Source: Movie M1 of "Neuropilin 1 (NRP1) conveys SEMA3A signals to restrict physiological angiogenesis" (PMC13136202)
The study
The authors lower or remove both zebrafish Nrp1 genes, nrp1a and nrp1b, using morpholinos or mutant lines, and examine the vessels of the embryo trunk. They also test the secreted guidance cue SEMA3A, in embryos and in cultured human endothelial cells.

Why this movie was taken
The text cites Movies M1 and M2 together, where it compares primary intersomitic vessel (ISV) sprouting in controls with that in embryos deficient for both Nrp1 genes. The file has no descriptive caption, so it is unsure which condition this is (possibly the control of the pair) and whether morpholinos or mutants were used. It is a single greyscale panel of a living embryo trunk, most likely showing an endothelial kdrl reporter (EGFP or mCherry). ISVs first sprout from the dorsal aorta at about 22 to 36 hours post fertilisation. No clock or scale bar is visible in the frames supplied; the frame interval is not known.

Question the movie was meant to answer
How do the ISVs grow over time in this embryo, and what paths do they take?

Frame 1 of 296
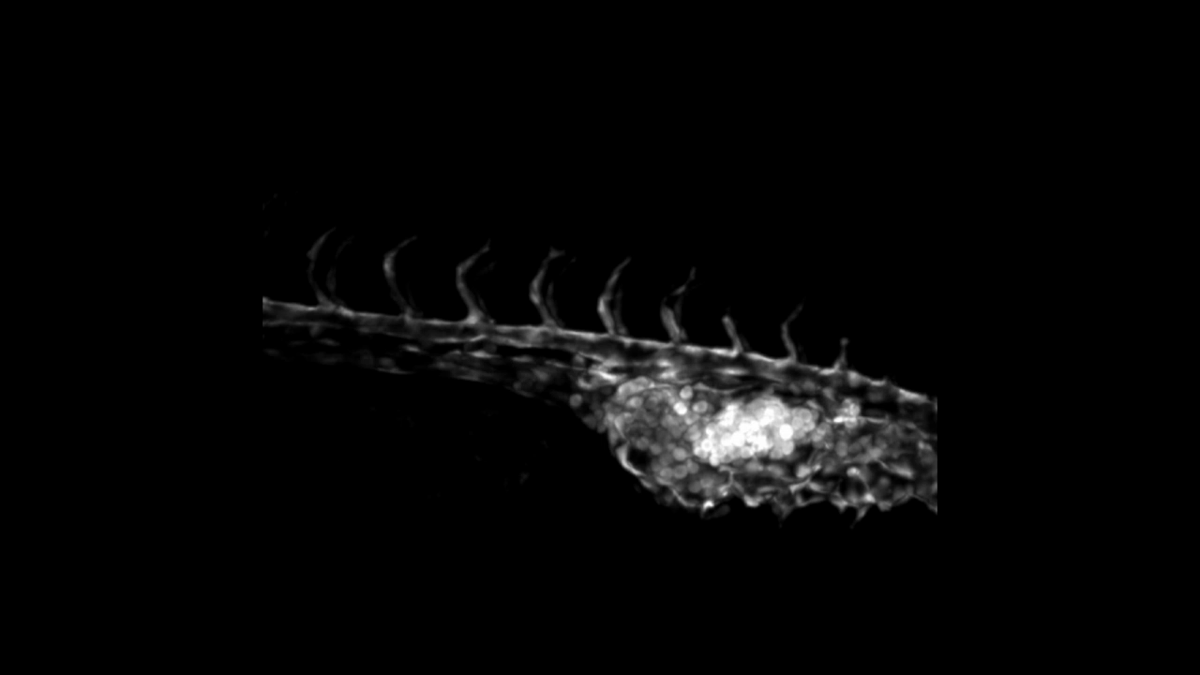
The endothelium of the embryo's trunk and tail is building its first intersomitic vessels (ISVs). In zebrafish generally, Vegfa from the somites induces dorsal aorta cells to become tip cells, which climb between somites with stalk cells behind, then branch at the dorsal neural tube and join neighbours into the dorsal longitudinal anastomotic vessel (DLAV). Somite-derived semaphorins acting through PlexinD1 help confine them to the boundaries [PMC6499541]. NRP1 can serve as a receptor for both VEGF-A and SEMA3A, so losing it could affect growth, path or both; the movie tests how sprouts extend and steer, though this embryo's condition is unknown.

Sprouting is already underway. The ISVs rise from the aorta in a series that is broadly longer toward the head and reduced to a stub and small bumps toward the tail, matching the head-to-tail order of somite maturation. The seventh breaks the order: it is only about two-thirds as tall as the younger eighth, so sprouts do not start or grow in strict sequence. The longer ones bend partway up, as expected along chevron-shaped boundaries, and several show a fainter partner, probably the ISV on the opposite side. No DLAV links them yet.

Below the aorta, rounded cells packed behind the yolk extension are probably primitive blood cells in the posterior blood island. Along the ventral edge, endothelial cells extend pointed protrusions, probably the early caudal vein plexus.

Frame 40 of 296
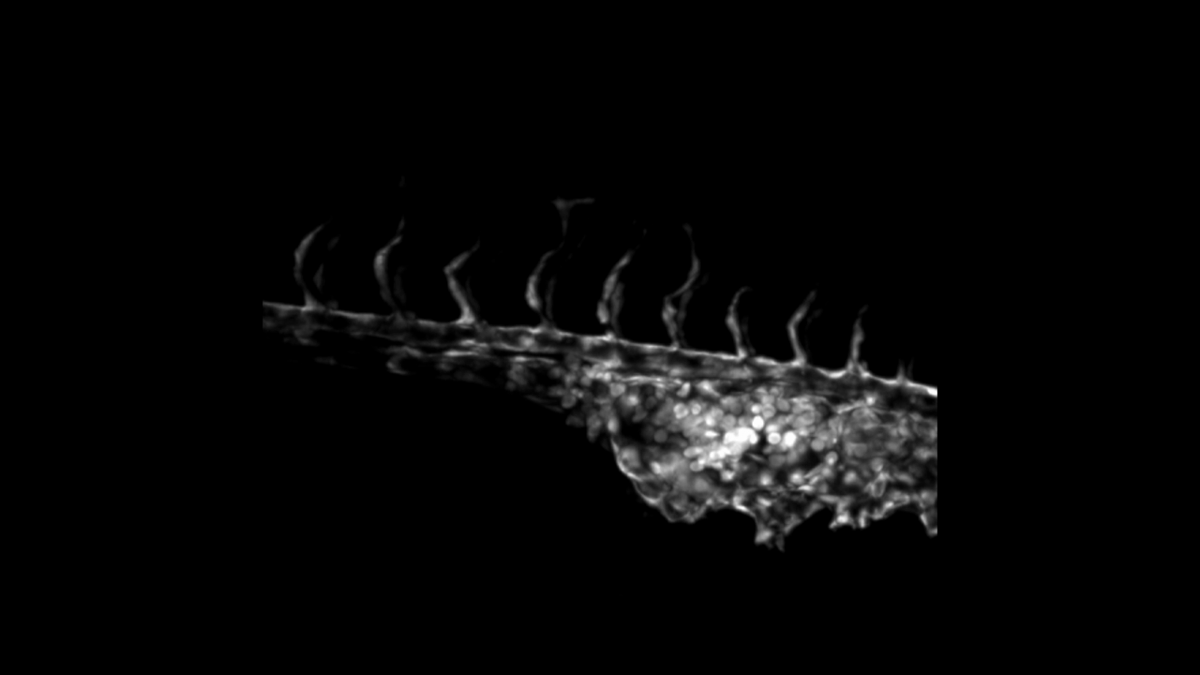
The sprouts are advancing individually. The fourth ISV from the head overtakes older neighbours: its tip first thins upward past the bend, then reaches a dorsal level and spreads two arms along the body axis. This T shape is how tip cells normally begin the DLAV, probably as they meet the dorsal neural tube. The sixth ISV also climbs, while the first and third gain little, so head-to-tail order no longer predicts length. They may be pausing near the horizontal myoseptum, as ISVs often do; faint signal above the second suggests a dim leading tip could be missed. Uneven progress alone cannot identify the condition. Toward the tail, younger sprouts lengthen and another emerges, so the aorta is still supplying tip cells.

Below, the packed blood cells loosen, perhaps as they begin entering circulation. The ventral endothelium pushes out a spike that broadens into a multi-pointed sprout, supporting caudal vein plexus formation; in other work this is largely BMP-driven.

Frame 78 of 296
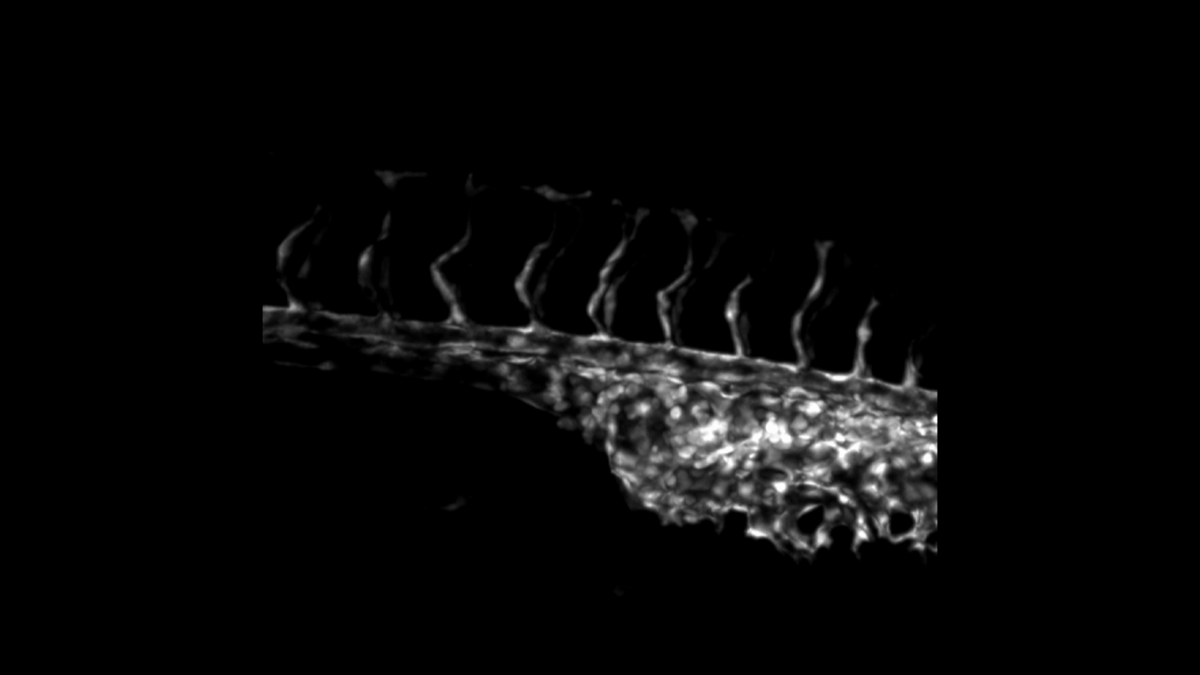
The paused ISVs are resuming their climb, so the halt partway up was temporary for most of them. The second ISV's body extends up to the faint signal seen earlier, confirming it as a dim leading tip, which then spreads along the body axis. The third follows to the dorsal level, and the fifth, sixth and eighth climb and broaden at their tips. The fourth, already there, lengthens its arms toward its neighbours, but gaps remain, so no continuous DLAV has formed. Tips still turn at a similar dorsal level, suggesting they read a shared positional cue. The eighth, ahead of the seventh from the start, now pulls far away from it, because the seventh barely advances; a bright swelling in the seventh's shaft is probably a nucleus-containing cell body. This local unevenness still does not reveal the condition.

Ventrally, neighbouring pointed sprouts converge and close around a gap, and a second loop follows nearer the tail. The caudal vein is thus probably becoming a plexus by sprout fusion, though overlap in projection could mimic some contacts.

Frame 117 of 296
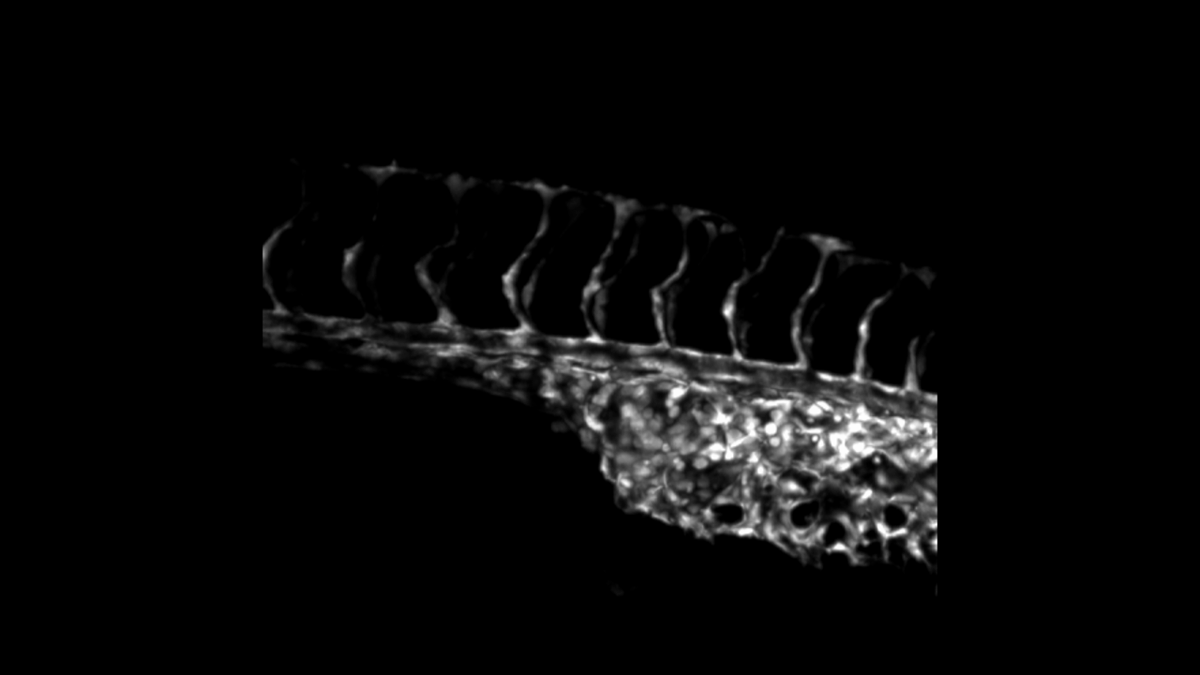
The dorsal tips are assembling the DLAV while some of their cells probably divide. In the eighth ISV, a cell below the tip rounds into a bright body near frame 87, and at the next time point a narrow neck separates a tip portion from a shaft portion; a cell in the fifth's upper shaft rounds and elongates soon after. Dividing tip cells in other embryos round up, furrow and stay joined by a thin bridge [PMC4610218], so mitosis during sprouting fits, though no nuclei are labelled. The second to sixth ISVs have broadened at their shared dorsal level and a thin, beaded line nearly spans them; dim stretches could be early contacts or remaining gaps, and no flow is evident.

The seventh ISV ends its pause, sending a slender process toward the eighth while the swelling in its shaft stays near the bend. The ninth climbs to the dorsal level, and the tenth still lags. Paths remain confined to one route per segment, so sprouting and steering work well in this embryo. That favours the control, but does not exclude partial NRP1 loss.

Ventrally, a notch on the head side and a smaller gap beside the first loop both become enclosed. The earlier loops persist, strengthening the case for real plexus fusion.

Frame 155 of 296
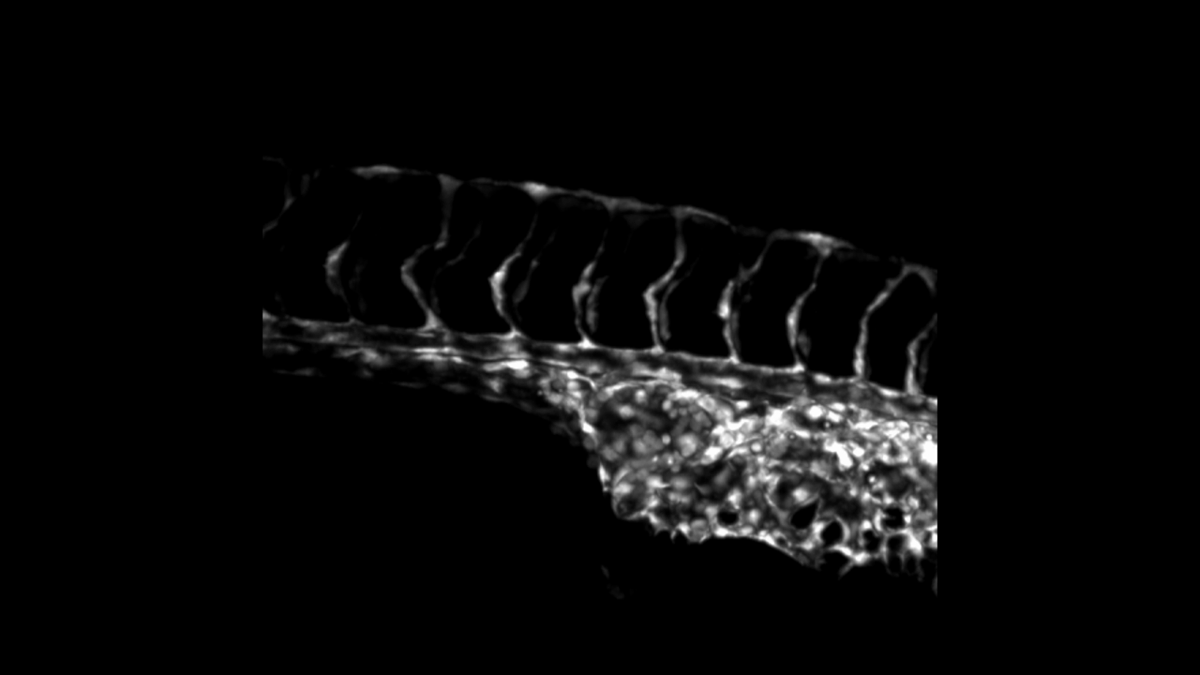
The ISVs are shifting from climbing to linking into a DLAV. From the third to the sixth, triangular tips flatten along the body axis and the beaded line becomes smoother and more continuous, as expected when tip cells elongate along each other and extend their junctions. The seventh, formerly the laggard, now curves over to the eighth's head-side arm. Only a faint strand spans the sixth to the seventh, so that connection is unproven, and no flow or open lumen is evident in the DLAV.

In the ninth, a cell near the dorsal turn rounds up near frame 138 and the link ahead of it fades out; within a few time points the cell spreads again and the link returns. This is probably another division, and the connection survives it. The third's upper shaft thickens from a thread, probably because endothelial cells move or spread into it behind the tip, while the second's stays thin. The tenth climbs. Routes still follow single boundaries, again favouring the control without proving it.

Ventrally, the head-side gap shrinks to less than half while the first-formed and tailward gaps persist, and a small new gap is enclosed between them, so the plexus is remodelling. Spikes along its ventral edge, most of them toward the tail, suggest continued sprouting.

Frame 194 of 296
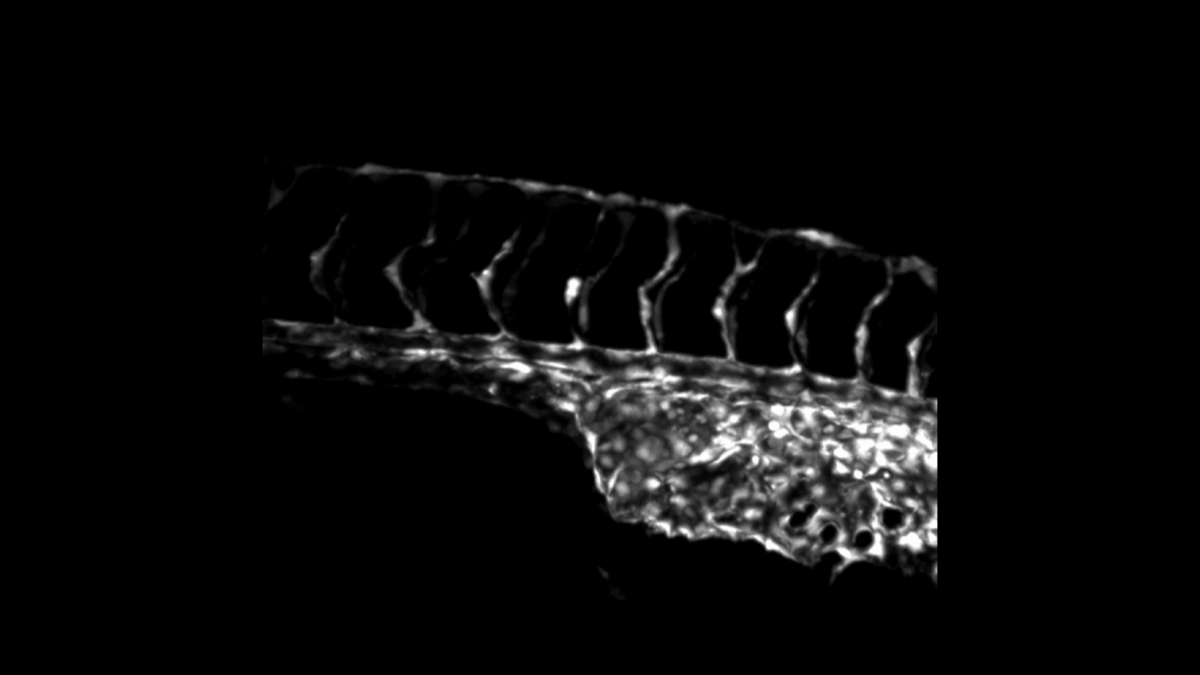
The dorsal tips have nearly finished linking into one DLAV. A thin line now runs from the first ISV to the ninth, including the previously doubtful sixth-to-seventh stretch. The seventh, already leaning toward the eighth, sends a second slender branch up to this line, making a Y that probably reflects a tip cell contacting both neighbours. Continuity does not prove an open lumen.

Behind the tips, endothelial cells redistribute. In the fifth ISV, a cell near the bend contracts late into a bright, two-lobed body, leaving thin strands above and below. This is probably mitotic rounding, as in the ninth earlier, although death or retraction could look similar until daughters appear. The third's upper shaft thins again, so its earlier thickening was not lasting; movement out of focus may contribute.

Ventrally, the head-side gap narrows to a slit but stays open. The first-formed gap keeps its oval shape until the present time point, when something divides it into two lobes, perhaps an endothelial bridge or a cell lying across it. Rounder gaps toward the tail persist while the head-side edge smooths, so remodelling now outweighs sprouting there.

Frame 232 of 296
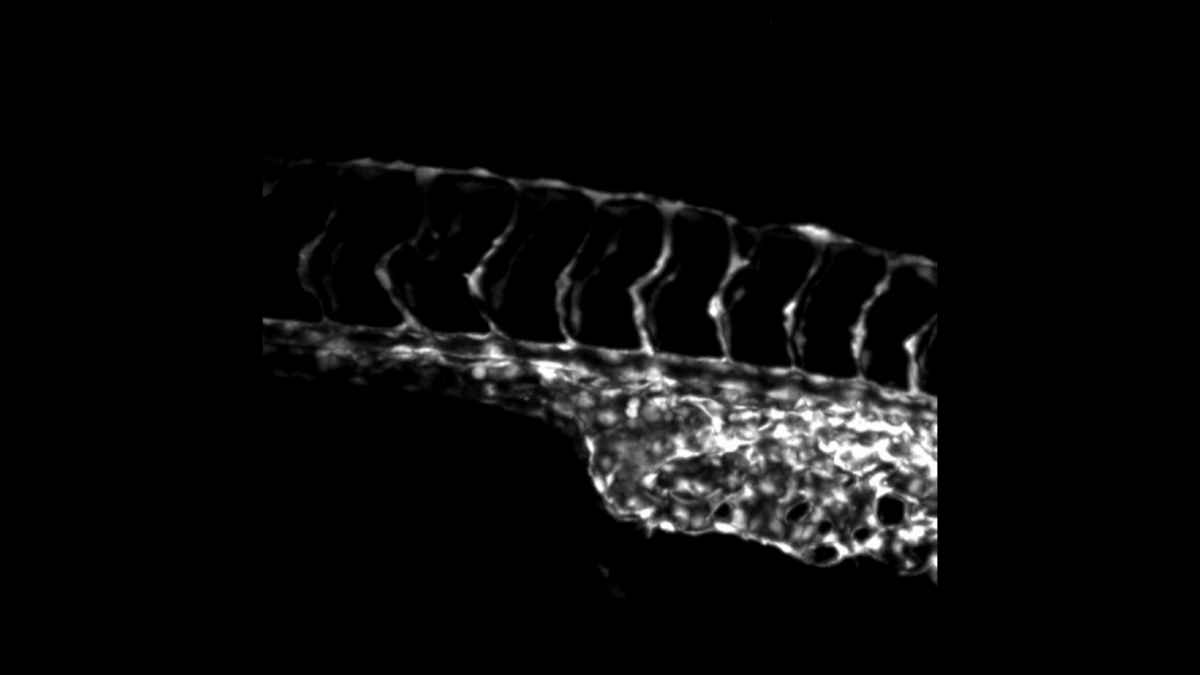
The endothelium is turning its linked sprouts into a more continuous network. In the fifth ISV, the compact bright cell spreads back out soon after the last note, and the shaft becomes continuous from aorta to DLAV. Quick recovery without fragments favours mitotic rounding over death, though two daughters cannot be resolved. The fourth ISV's upper shaft also fills in up to the DLAV, probably by cells spreading or moving along it.

The seventh ISV remodels its Y: the branch rising directly to the DLAV thickens while the older arm toward the eighth fades to a thread, probably because its cell is withdrawing from the redundant connection. Shafts still keep to single routes, but an open lumen or flow remains unproven.

Ventrally, the two-lobed gap is a single oval again at once and then shrinks, so whatever crossed it did not persist. A loop closes at the ventral edge and the largest tailward gap widens by about half. The head-side slit reopens modestly rather than disappearing, so narrowing of a gap between venous channels is not yet a one-way step here.

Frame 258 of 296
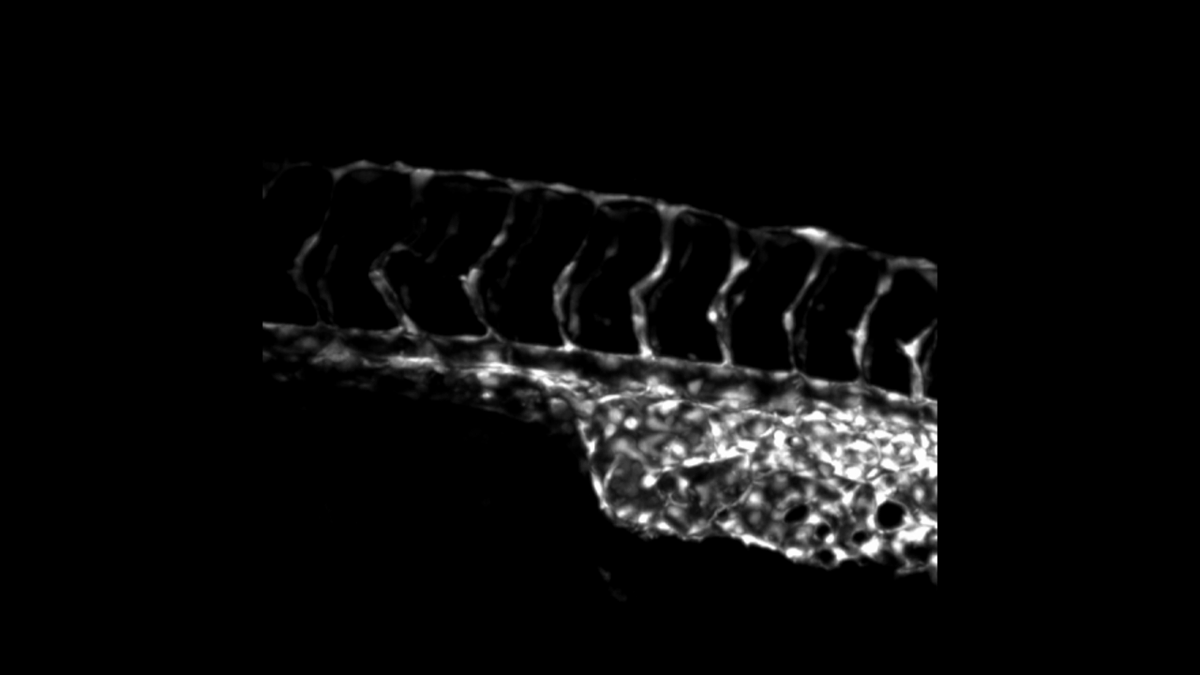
The trunk vessels are shifting from building connections to enlarging and refining them. The dorsal aorta's dark interior deepens, and a few rounded cells, probably blood cells, appear within it, suggesting lumen expansion; onset of flow remains unproven. Below the feet of the second and third ISVs, wedges of endothelium now rise from the level of the vein across the aorta. They are probably early secondary sprouts from the posterior cardinal vein, which in other work leave it at about 32 to 36 hours, some joining an ISV and turning it into a vein [PMC8205915]; overlap in projection is possible.

Beneath the aorta, thin endothelial walls outline broader compartments, probably venous channels widening, while the largest tailward gap persists and the head-side gap shrinks again.

The DLAV is holding, and the third ISV's upper shaft stays very faint. In the seventh, the swelling near the bend condenses into a small bright body that remains compact beside a dark slit. Unlike the fifth's quickly spreading cell, it could be prolonged rounding, a dying cell or a cell body displaced by lumen formation.

The ninth extends a short side spike, then partly retracts it, the fourth begins a thin headward filament at its bend, and the tenth shows a head-directed spur. None forms a branch, so single-route patterning persists.

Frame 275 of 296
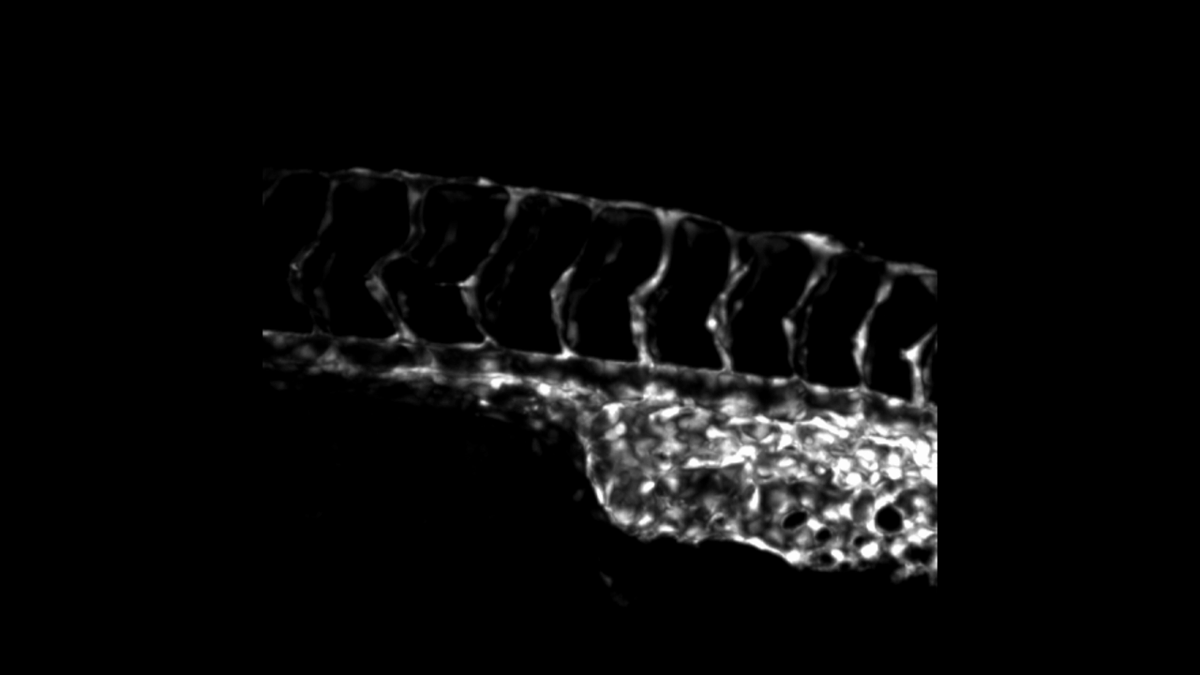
The young vessels keep remodelling after linking up. The third ISV regains its upper shaft: two fine parallel strands first extend down from its DLAV junction, then reach the bend, leaving a continuous path. A cell at the junction is probably spreading down along the existing thread, perhaps around a forming lumen where the strands run in parallel, although neither lumen nor flow is proven.

The fourth ISV's thin headward process, already present at its bend, persists, thickens at its base and lengthens; it is probably a filopodium probing near the horizontal myoseptum. The ninth's side spike retracts, so such probing need not become a branch. Below the ninth, a faint strand begins to cross the aorta from the venous side toward the ISV's foot, probably a secondary venous sprout like those suspected farther toward the head. The seventh's bright body remains compact, which makes ordinary mitotic rounding less likely.

Ventrally, the thin wall between two compartments breaks and its lower end shrinks to a stub, consistent with venous channels merging, and the head-side gap collapses to a trace. A bright, teardrop-shaped cell appears near the wall's upper end and remains; it could be the recoiling endothelial cell or a lodged blood cell. The tailward gaps persist.

